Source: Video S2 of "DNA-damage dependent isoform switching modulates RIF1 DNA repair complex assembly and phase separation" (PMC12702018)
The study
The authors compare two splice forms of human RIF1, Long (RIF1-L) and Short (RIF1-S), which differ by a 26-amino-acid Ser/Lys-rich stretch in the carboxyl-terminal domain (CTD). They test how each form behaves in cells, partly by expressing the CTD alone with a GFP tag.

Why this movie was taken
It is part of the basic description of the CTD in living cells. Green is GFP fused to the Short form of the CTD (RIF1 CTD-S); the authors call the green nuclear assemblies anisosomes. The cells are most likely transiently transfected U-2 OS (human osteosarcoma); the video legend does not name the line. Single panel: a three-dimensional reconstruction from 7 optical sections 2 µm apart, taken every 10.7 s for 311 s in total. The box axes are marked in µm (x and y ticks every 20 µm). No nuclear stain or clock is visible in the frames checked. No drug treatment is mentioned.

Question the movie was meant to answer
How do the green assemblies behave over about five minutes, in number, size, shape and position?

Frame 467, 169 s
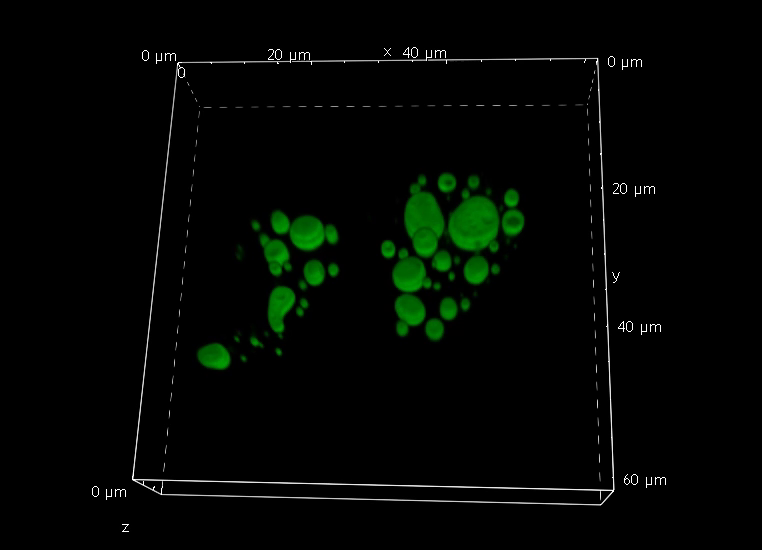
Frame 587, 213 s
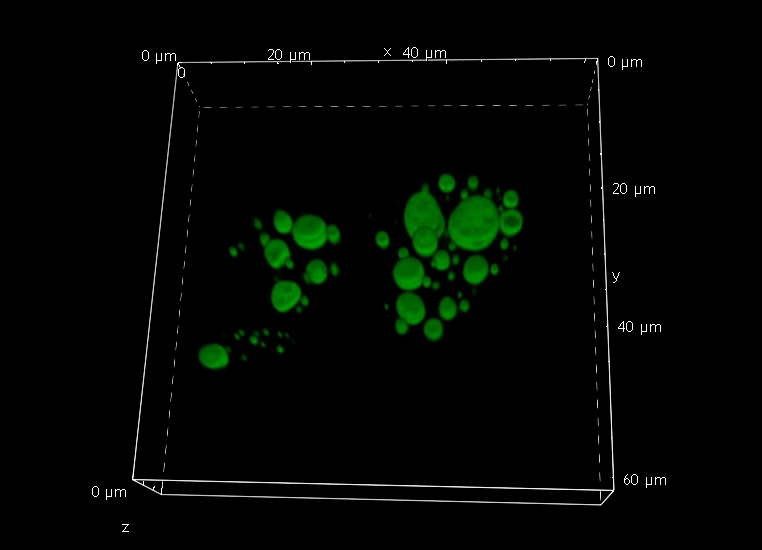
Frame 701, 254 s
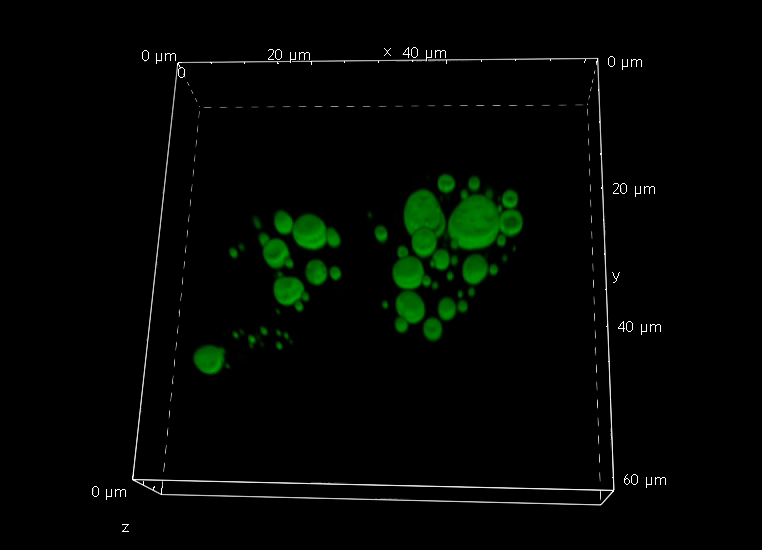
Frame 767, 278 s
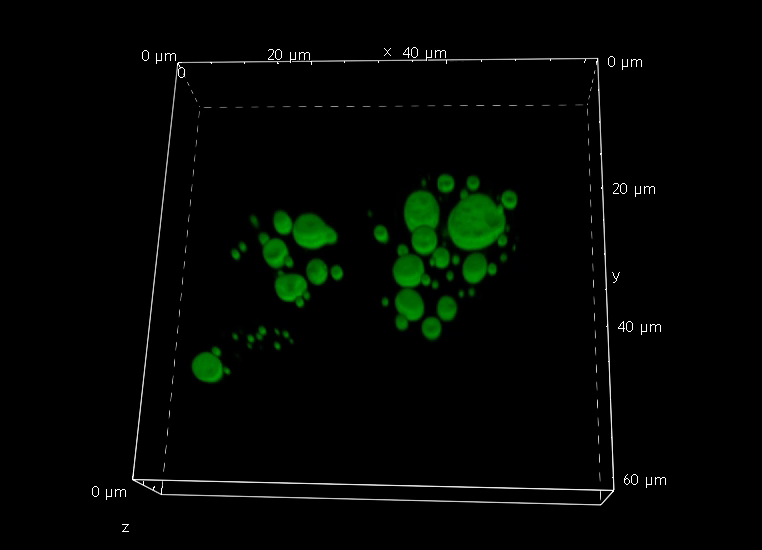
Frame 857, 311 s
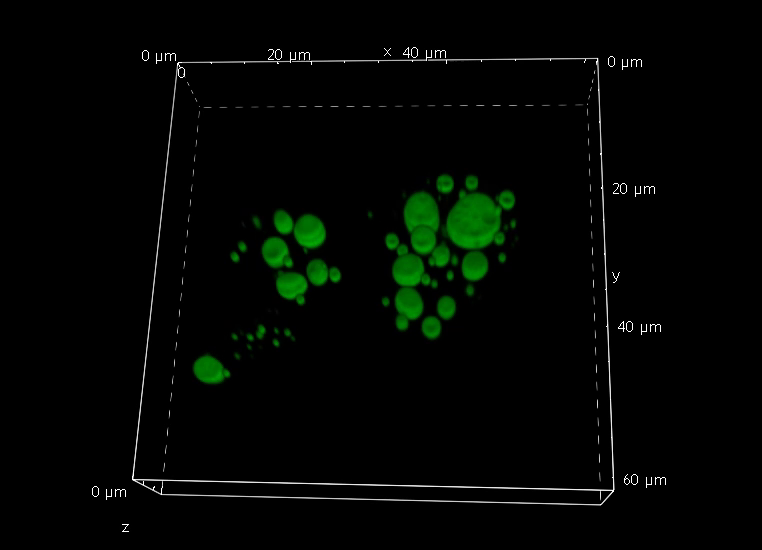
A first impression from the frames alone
A dim core survives fusion and is carried into the largest body as an enclosed inclusion. Seen: the ringed rim droplet opens into the largest body around 270–278 s, and a dim patch is still present near the entry site at 311 s while the outer outline has smoothed. Inference: the core is immiscible with the CTD-S shell material and keeps its identity for at least 30 s after the shells join. A mere dilution of GFP would be expected to mix away.

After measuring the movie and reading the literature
Hollow droplet keeps its core after one fusion
In one of three fusions of hollow droplets seen in this movie, the dim centre of the smaller RIF1-fragment droplet stayed visible as a pocket in the larger one for at least half a minute, a "multi-chamber" fusion that the authors already describe for this movie.

The RIF1 CTD-S fragment makes hollow, liquid-like shells in the nucleus. Does the dim centre of one shell survive fusion with a bigger body?

In the event pointed out, yes; as a rule, no. Of three clearly ringed droplets found entering another body in this movie, one kept its dim core. The other two lost theirs within about 11-21 s. In Movie S3 (a CTD-L mutant, one plane), two small rings enter larger ones; one core sits as a second chamber for two frames, and both are gone within about 2 s.

The tests that would settle the mechanism cannot be run on these files: no core marker, no fine sections, no bleaching inside a fused body. What is seen is a dim pocket in a shaded projection. That it is sealed in depth, or holds a material that will not mix, is untested.

The event itself is solid. The file holds 30 volumes, each repeated for about 30 frames, so the window contains five real time points. A bright bridge forms at 257 s, the shells are open to each other at 268 s, and the outline is nearly round by 278 s. The core moves inward by about 18 pixels (roughly 2 µm), loses about half its apparent contrast, then holds steady from 278 to 310 s (100 to 91 px). It is bounded by brighter signal in projection, and a solid droplet entering another body leaves no pocket.

One correction: a smaller dim patch had sat near the entry site since about 118 s. Both patches are visible at 268 s and only one afterwards, so the final pocket is probably the two merged (inference). A pocket open towards the viewer remains possible, since sections are 2 µm apart and the core is about 1.5 µm. Contrast stays flat for longer than the published FRAP half-time of about 17 s, which speaks against simple dilution but measures a different exchange.

The source paper already covers this. It says anisosomes fuse into single- or multi-chamber structures, cites this movie, and draws two rings, then one body with two chambers, then one ring. That scheme fits both the kept and the lost cores. The nearest other paper, on TDP-43 shells in yeast, reports fusion retaining a central hollow core, with Hsp70 and Sis1 in it. What is left as new is one pocket's lifetime and a count of one in three; a link with core size is only a suggestion.

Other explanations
1. Cleft, surface pit or depth overlap, including a pocket still open towards the viewer (about 13%). For: 2 µm z-steps; rendered view; opening and closing reported by the authors. Against: outline nearly round by 278 s, patch bounded on all sides in projection, no narrowing in 32 s. Not excluded.

2. Growth of the pocket already in the large body (about 10%). For: patch there since about 118 s, and the final patch is at the same place; other ringed droplets lost their cores. Against: it was steady at 12-27 px for about 150 s and 91-100 px right after entry; two separate patches at 268 s.

3. Diluted GFP still mixing (about 2%). Against: flat contrast for 32 s.

4. Repeated frames, bleaching or drift (below 1% as sole cause). Frames are repeated but were averaged per volume; body mean stays about 105-111.

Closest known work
PMC12702018 (source; passages and Fig 7 opened): same process in the same movie; gives no lifetimes or counts.

PMC12688062 (opened): nearest other paper. RNA-binding-deficient TDP-43 shells in yeast; time-lapse "captured the fusion of individual shell structures into a single assembly while retaining a central hollow core"; core enriched in Hsp70 and Sis1. Same behaviour with core identity; different protein and organism. 

PMC11465050 (opened): hollow nuclear poly-PR condensates inferred to fuse into larger hollow spheres. PMC12594852 (opened): hollow FUS-ERG/DNA condensates with a stable cavity; no core fusion in the passages read. PMC10275875 (opened; abstract passage only): vacuoles in DNA droplets that grow and pop.

Left as new: only the lifetime of one pocket (at least 32-43 s) and the count of 1 of 3.

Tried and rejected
Generality of core survival: rejected, 1 of 3 ringed entries in S2 and 0 of 2 in S3 beyond about 2 s. 

Closing-based darkness on the control body (73-88 throughout) was edge-dominated and discarded for line profiles. The same fault affects the numbers for the (392,304) event in a check, so that one rests on the picture. The first merge search failed because the drawn box was filled as an object; redone cropped, it still returned many false merges of touching droplets, so ringed entries were confirmed by eye and small ones may be missed. The level-set search missed the rim core in several pre-fusion volumes; only volumes where it was found are quoted. S4/S5 gave no fusion. Two searches for older work on vacuolated or nested condensates gave nothing closer.

